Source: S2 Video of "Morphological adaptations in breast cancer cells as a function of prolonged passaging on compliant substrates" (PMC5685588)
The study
The authors grow human breast cancer cell lines on collagen-coated polyacrylamide gels of different stiffness, or on standard tissue culture plastic (TCP, about 3 GPa). They measure attachment, proliferation, cell area and shape, and ask whether the surface on which cells were previously grown matters.

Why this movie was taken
It is one of a set of live recordings begun immediately after seeding, comparing cells with different culture histories on different surfaces. Here MDA-MB-231 cells maintained on TCP were harvested with trypsin and seeded onto a collagen I-coated gel of about 103 kPa, the stiff gel of the study. They had not been grown on gels before. Single field, transmitted light (described as brightfield in the methods; the frames look like phase contrast), 20X objective, no fluorescent marker. Images were acquired every 15 s for 5 h; the movie has only 27 frames, so it appears to be subsampled, and the interval between its frames is not stated. No clock or scale bar is visible. The paper does not identify the small dark specks in the background.

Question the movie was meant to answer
After seeding onto the stiff gel, do the shape and area of these cells change during the recording, and if so when and in how many cells?

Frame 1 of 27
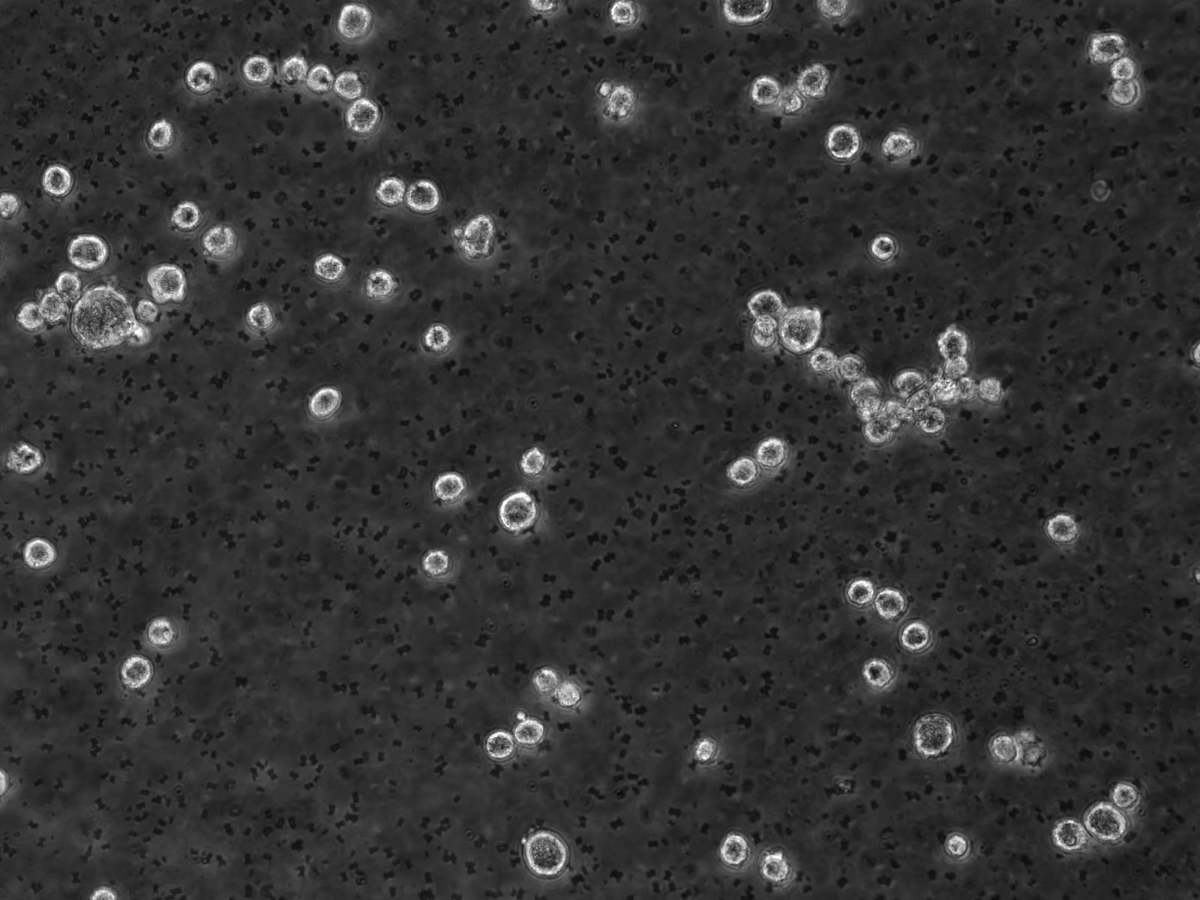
These are MDA-MB-231 cells, a mesenchymal-like, triple-negative breast cancer line, just detached from plastic and dropped onto stiff collagen-coated gel. Trypsin cuts the adhesions and some surface proteins, so cortical actomyosin tension pulls each cell into a ball. To spread, a cell must engage collagen, chiefly through integrins such as α2β1, and link them through talin and vinculin to actin. In other work, a matrix that resists pulling lets these links mature into focal adhesions, while Rac- and Arp2/3-driven actin assembly pushes out lamellipodia. The experiment asks whether cells whose history is all on plastic spread on this 103 kPa gel, how soon, and how many.

At this point essentially no cell has spread: nearly all are compact, refractile spheres with bright rims, so they are still thick, and none shows a flat, thin lamella. Attachment cannot be judged from one frame. A few carry small knobs, probably blebs or adhering fragments. Many cells are single, but others sit in pairs, chains and one large aggregate, probably from incomplete dissociation or contact while settling; there, cells may hold one another rather than the gel. Sizes vary widely, and the few very large cells may be polyploid, though nuclei cannot be resolved well enough to tell.

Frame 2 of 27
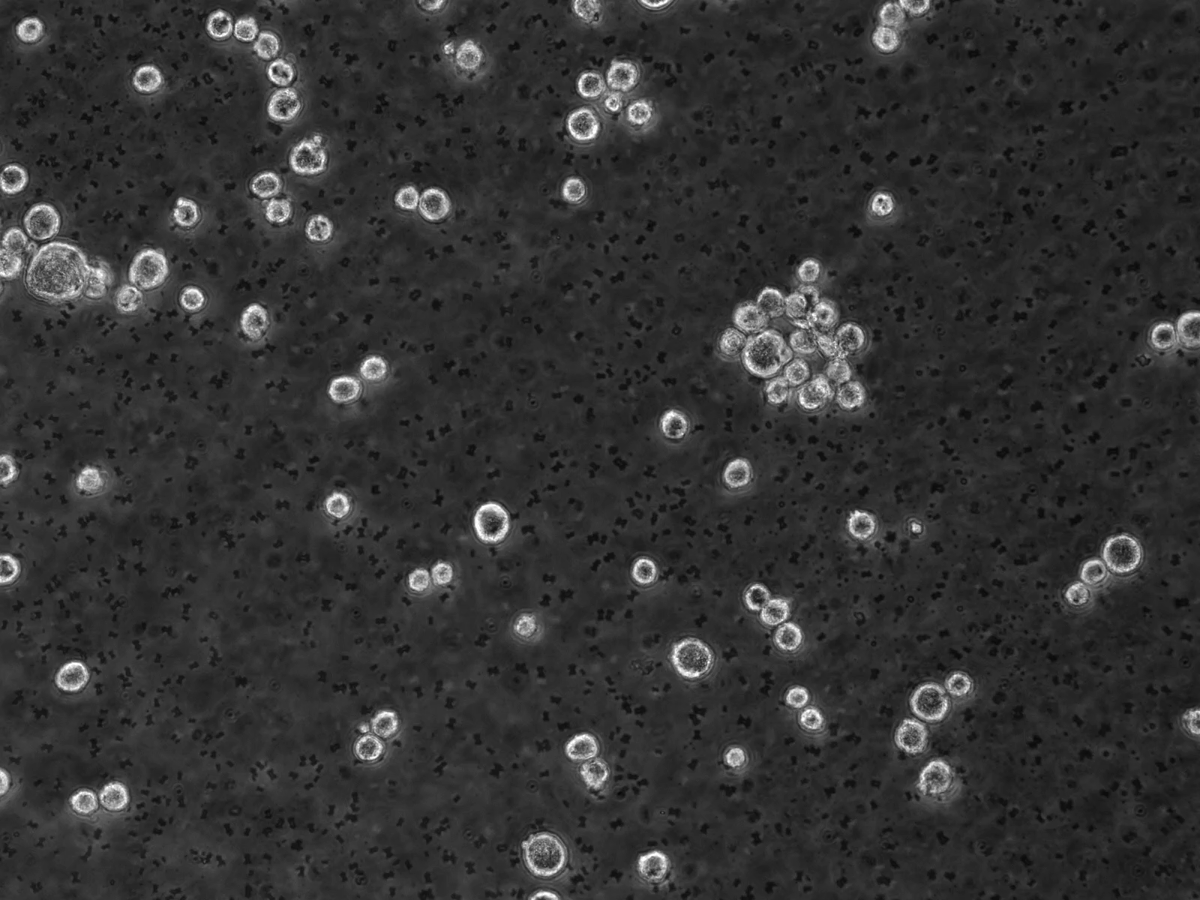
Most of these cells have not yet anchored to the collagen. They remain round and refractile with no lamellae, yet they have shifted by several cell diameters while the specks beneath them, judging by their pattern, stay largely in place. Neighbouring groups travel different distances, so this is not simply stage movement. Round cells without protrusions are unlikely to be crawling, and convection or gentle flow is probably carrying them over the gel. Any integrin-collagen bonds are evidently too few or short-lived to resist it. A very large cell near the bottom hardly moves, though that alone does not prove attachment.

Cell-cell contacts look more durable: some pairs and trios appear to travel as units, and the straggling aggregate has gathered into a compact, rounded cluster around a large cell. MDA-MB-231 cells lack E-cadherin in other work, so weaker adhesions, sticky debris or flow may hold them together. The long gap makes individual identities uncertain, but no cell has visibly spread.

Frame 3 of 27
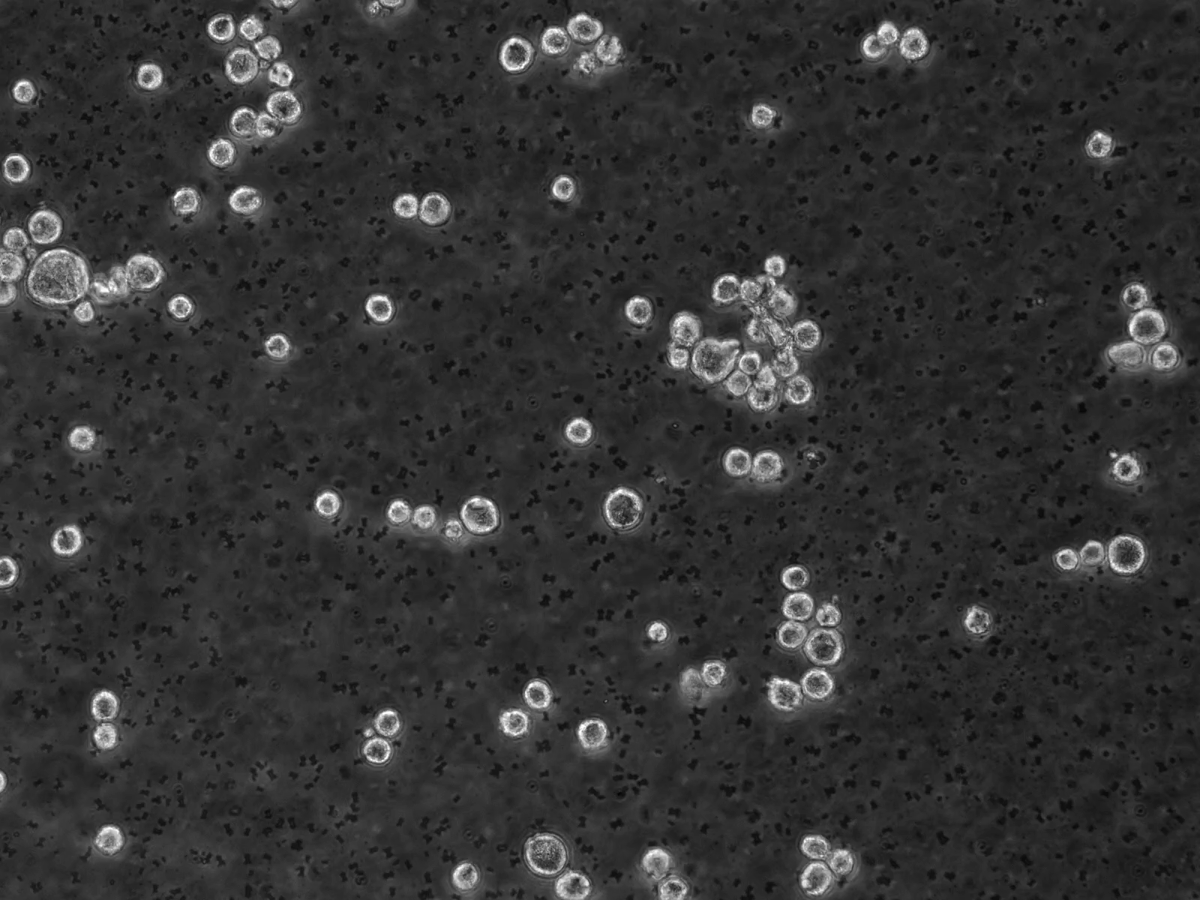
The population is now mixed in how firmly it holds the gel. Many single cells are still carried about and rearranged into new groups, which fits weak or absent integrin-collagen bonds. But the very large cells near the left edge and the bottom, along with a few pairs, sit almost where they were. They may have formed early adhesions, although weight, a larger contact area or slower local flow could also hold them, and they remain round.

The big aggregate has shifted and opened gaps, so its cell-cell contacts look less durable than I suggested earlier. Strand-like refractile material between its cells may be debris or DNA from damaged cells helping to tether them. Its largest cell now has a blunt lobe, and a cell in a group near the right edge is teardrop-shaped. These could be blebs, early protrusions or deformation by neighbours; neither shows a thin lamella. Spreading has not visibly begun.

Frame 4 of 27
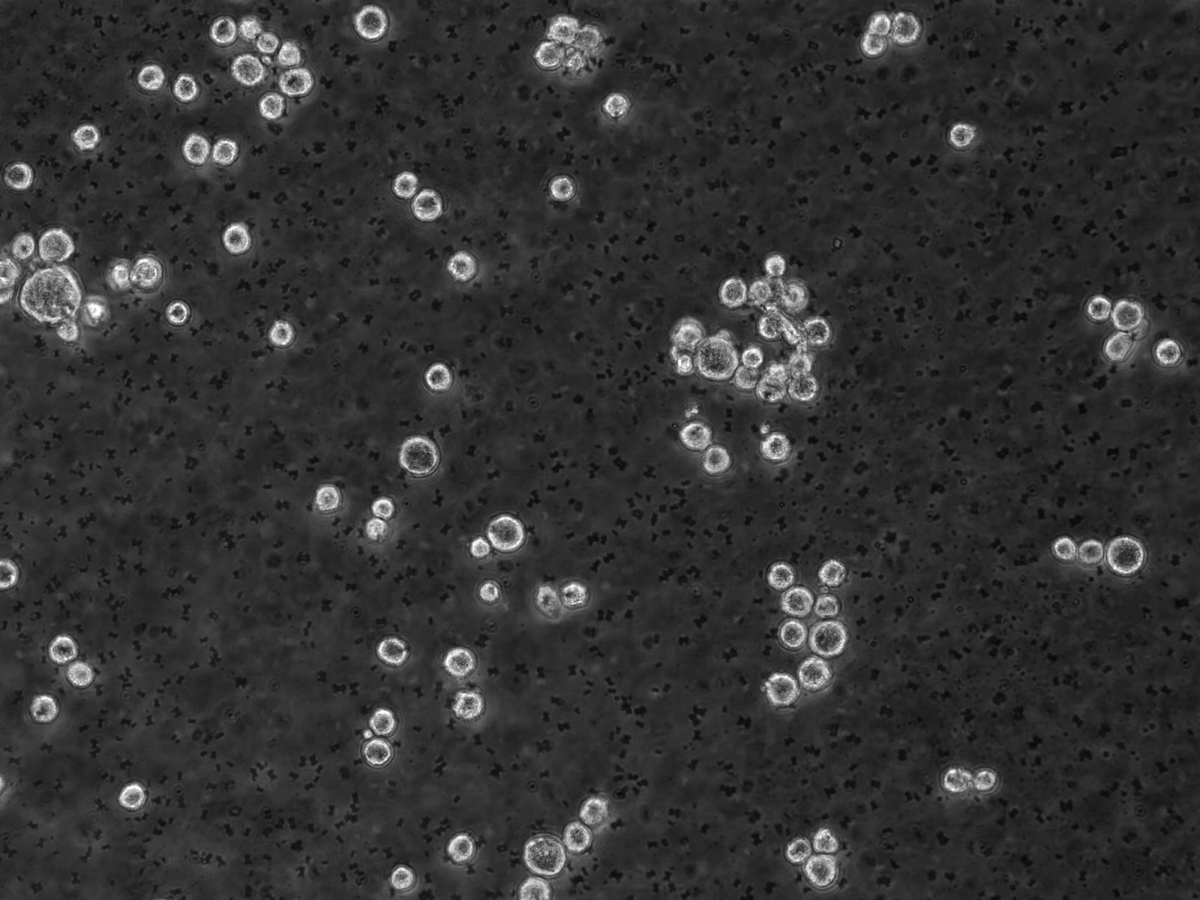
Anchorage to the collagen is probably building in a subset of cells, still without spreading. A lone cell in the upper middle, a pair at lower left of centre, the trio by the right edge and the giant cell at the bottom all hold nearly the same positions, while cells between them are displaced by several diameters. Small single cells are among those that stay, so weight alone is a poor explanation; early integrin-collagen bonds are likely, though locally slower flow remains possible. The giant cell near the left edge has shifted slightly and its neighbours have rearranged, so its hold looks less secure than I suggested.

The blunt lobe on the aggregate's largest cell has largely gone, and the teardrop-shaped cell near the right edge is now shorter. These reversals favour blebbing or deformation by neighbours over sustained actin-driven protrusion. The cells remain refractile and compact, with no visible lamellae.

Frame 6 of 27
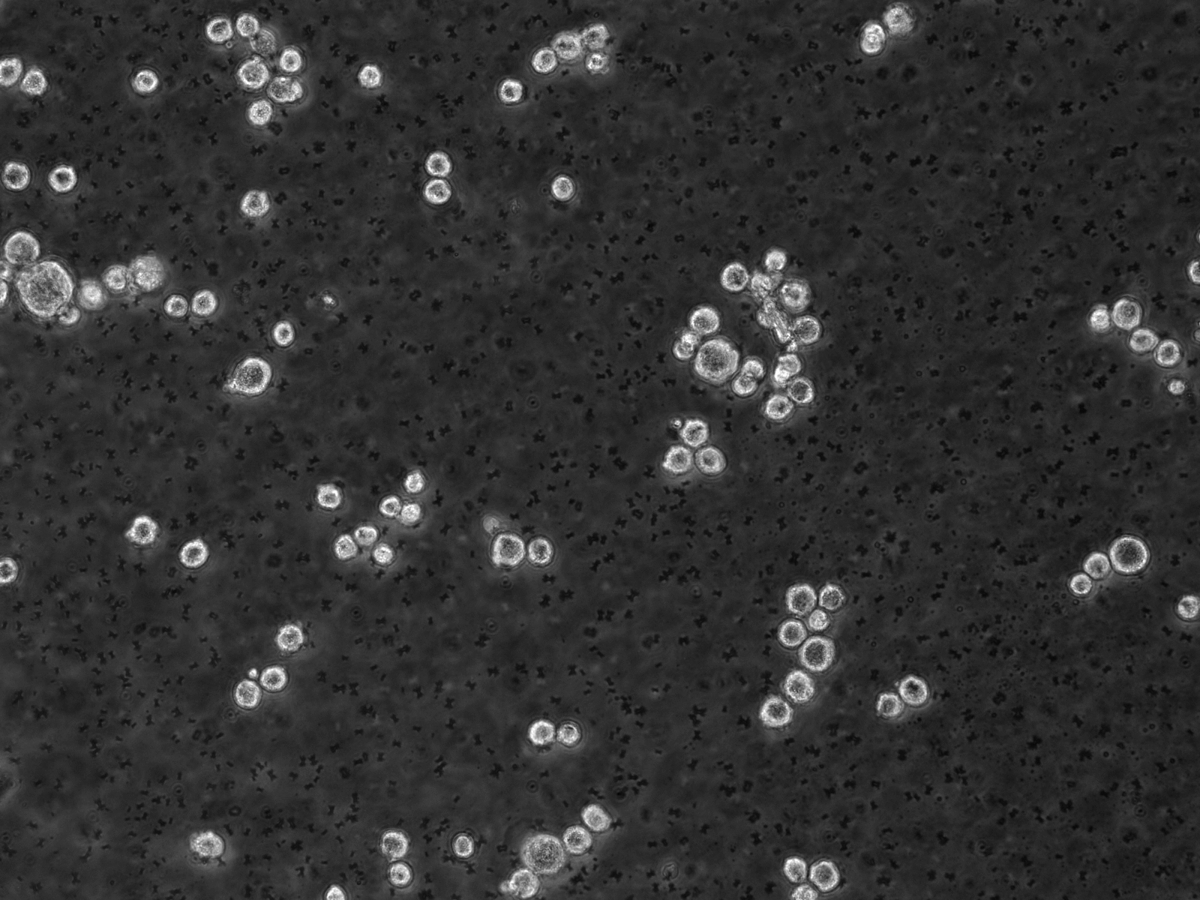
Anchorage now looks firmer in a minority of these cells, and it is coming before any spreading. The lone cell in the upper middle, several small singles left of centre and the giant cell at the bottom keep their places while neighbours are carried past or replaced. Because both small and giant cells hold, early integrin-collagen bonds remain more likely than weight alone. The three-cell chain near the right edge supports this: its largest cell stays put while the two smaller ones swing around it, as if held to that cell but not yet to the gel. The giant cell near the left edge has moved little over these two steps, but it is packed among neighbours and shifted before, so this says little about its own grip.

Several loose cells have knobby outlines, and one large cell left of centre now tapers to a rough point. Cortical contraction could produce such blebs, though adhering debris or an early protrusion remains possible for the point. The cells are still refractile and rounded, with no clear lamella.

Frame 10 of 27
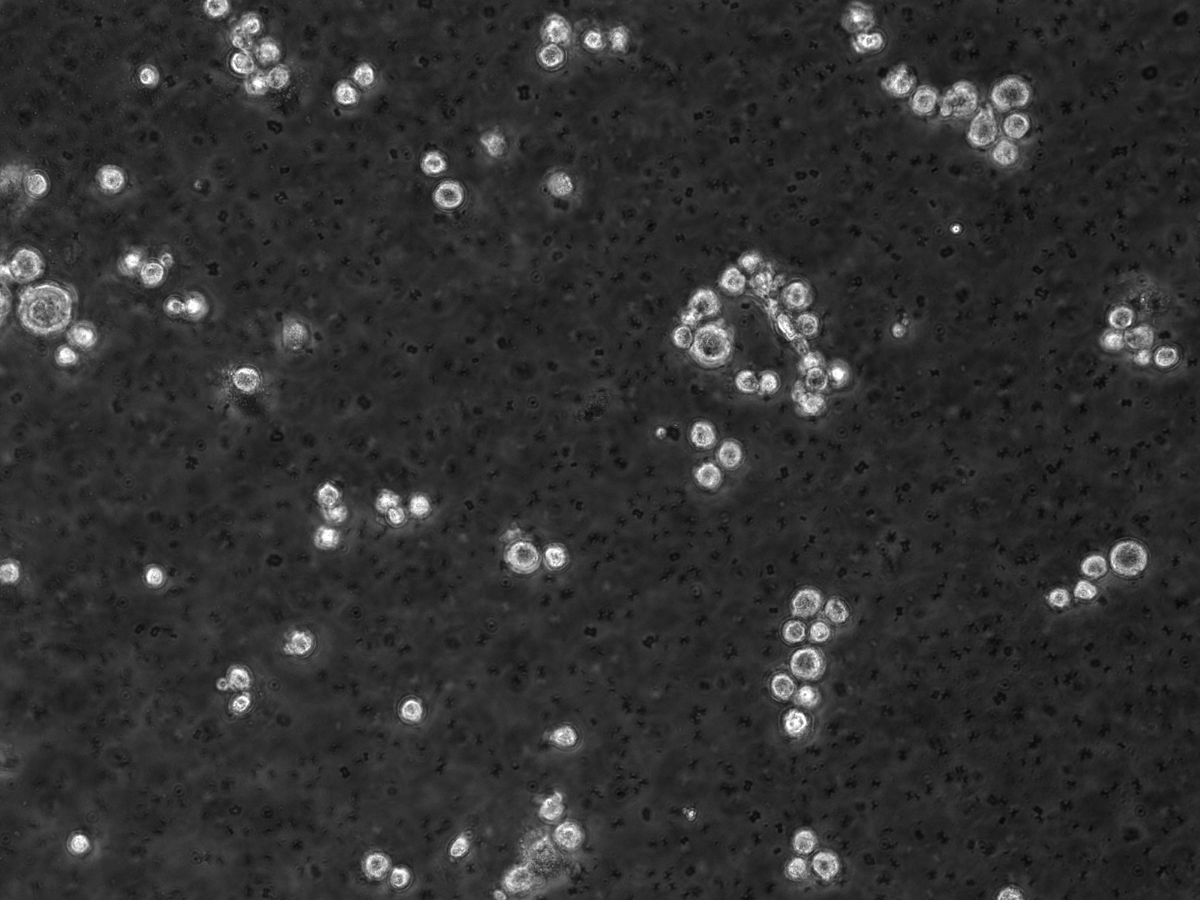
A few anchored MDA-MB-231 cells now appear to be starting to spread. The large cell left of centre, which had tapered to a point, first rounded up; its refractile body then shrank as a dim, granular apron grew around it. That fits cytoplasm thinning outward as actin pushes the margin over collagen held by integrins. The small cell beside it has lost much of its bright rim, and the giant cell at the bottom is now a dim, granular patch. A similar fringe borders the right-edge group. Membrane damage could also dim some cells, and slight defocus adds haze, but adjacent cells stay bright, so the change is cell-specific.

The bottom giant had held its place throughout, which supports anchorage before flattening. The lone upper-middle cell has also held its place but is still round, so holding on does not lead to spreading at once. The left-edge giant, also round, has shifted with its neighbours by up to about half its width and is not firmly held. Most cells are still spherical and some still drift. The central aggregate has opened into a ring, its cells probably still tethered by the strands.

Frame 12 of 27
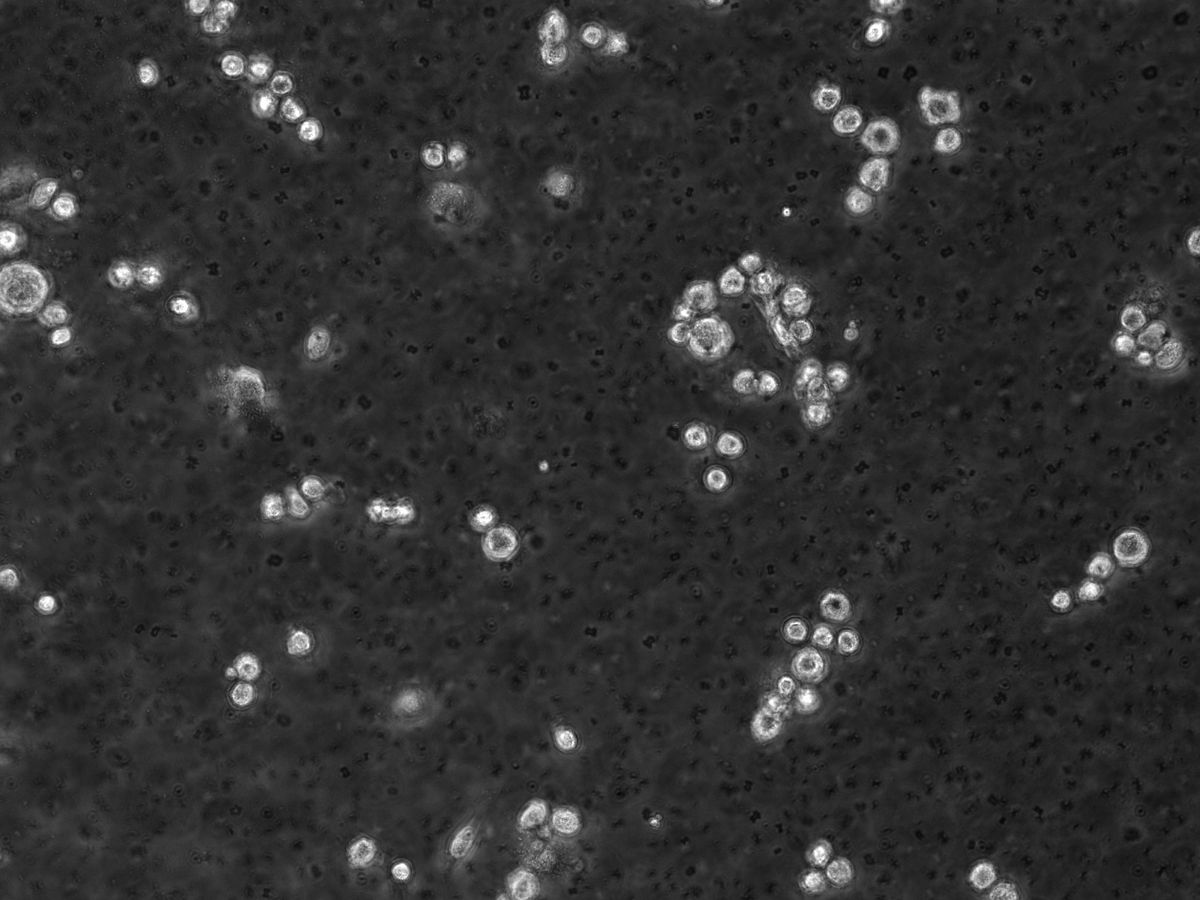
Spreading is now reaching more of these cells, probably because those with enough integrin-collagen bonds can turn actin assembly into outward growth. An upper-left-of-centre cell, still a bright sphere at frame 10, dimmed and then roughly doubled in width as a granular disc. A lower-left-of-centre single followed, thinning into a soft apron. Such even outlines fit isotropic spreading, though swelling after membrane damage could look similar. The bottom giant has thinned further into a granular sheet.

Shape change elsewhere makes damage a poorer general explanation: the large cell left of centre has become an irregular fan, its small neighbour is oval, and a cell near the bottom giant has stretched into a spindle. These probably reflect uneven protrusion and adhesion. One right-edge group cell has also broadened and dimmed.

Spreading cells remain a small minority; chains of round cells are still being carried along, and the left-edge giant is drifting with its neighbours.

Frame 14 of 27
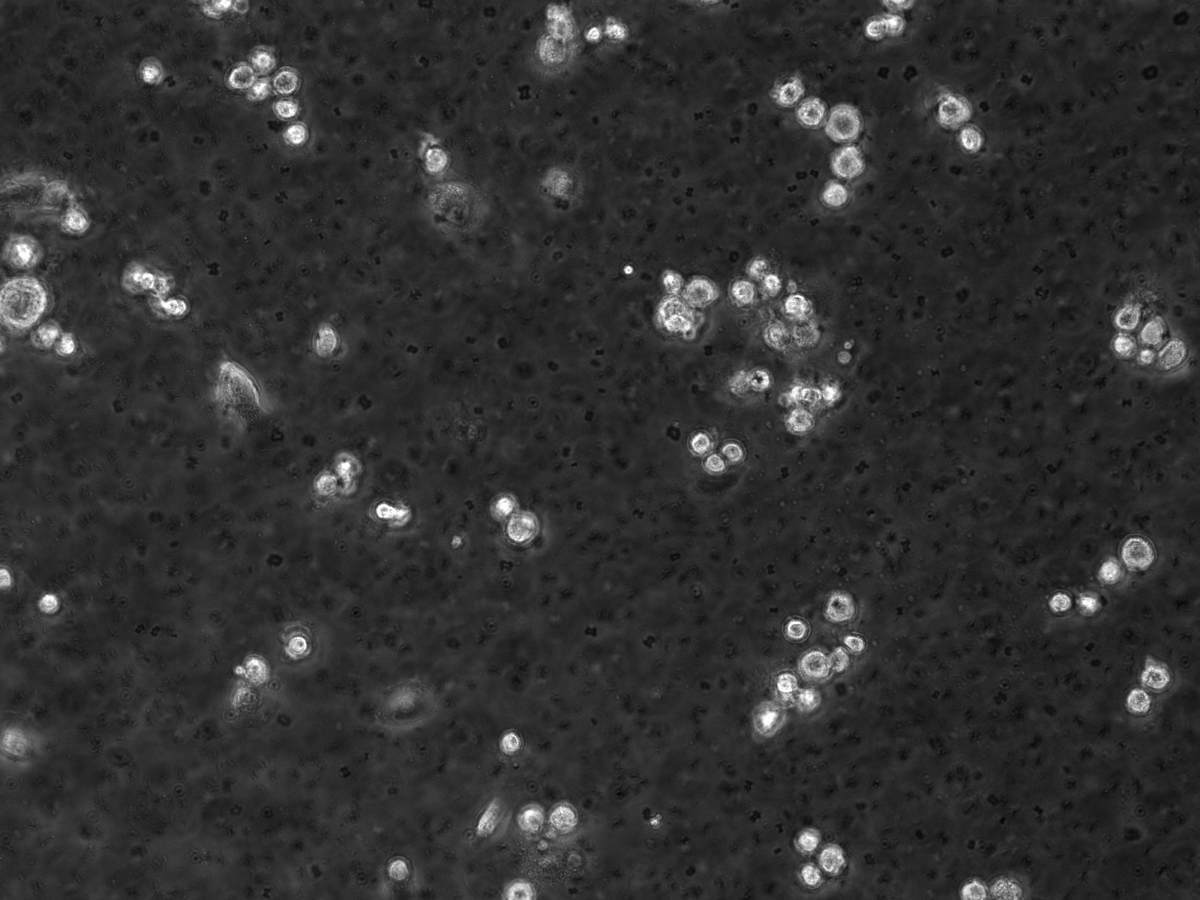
Polarity is now emerging in some spreading cells, probably as protrusion concentrates on one side and adhesions hold elsewhere. The large cell left of centre has gone from an irregular fan to a crescent with a sharp convex edge and a tapered opposite end. At the upper left edge, a cell has opened into a broad, streaked fan. The spindle beside the bottom giant has shifted toward it and shortened, possibly by crawling. Swelling after damage would not readily produce these shapes.

Progress is uneven. The upper-left disc has barely grown, so it may be paused or damaged, and the small oval cell near the crescent has partly re-rounded. The lower cell of a left-hand pair and one or two cells in the central aggregate have become dim and granular, perhaps starting to flatten. That ring has separated into clumps as its long strand disappeared, which fits a lost tether but does not prove one. Most cells remain round, and several groups still drift.

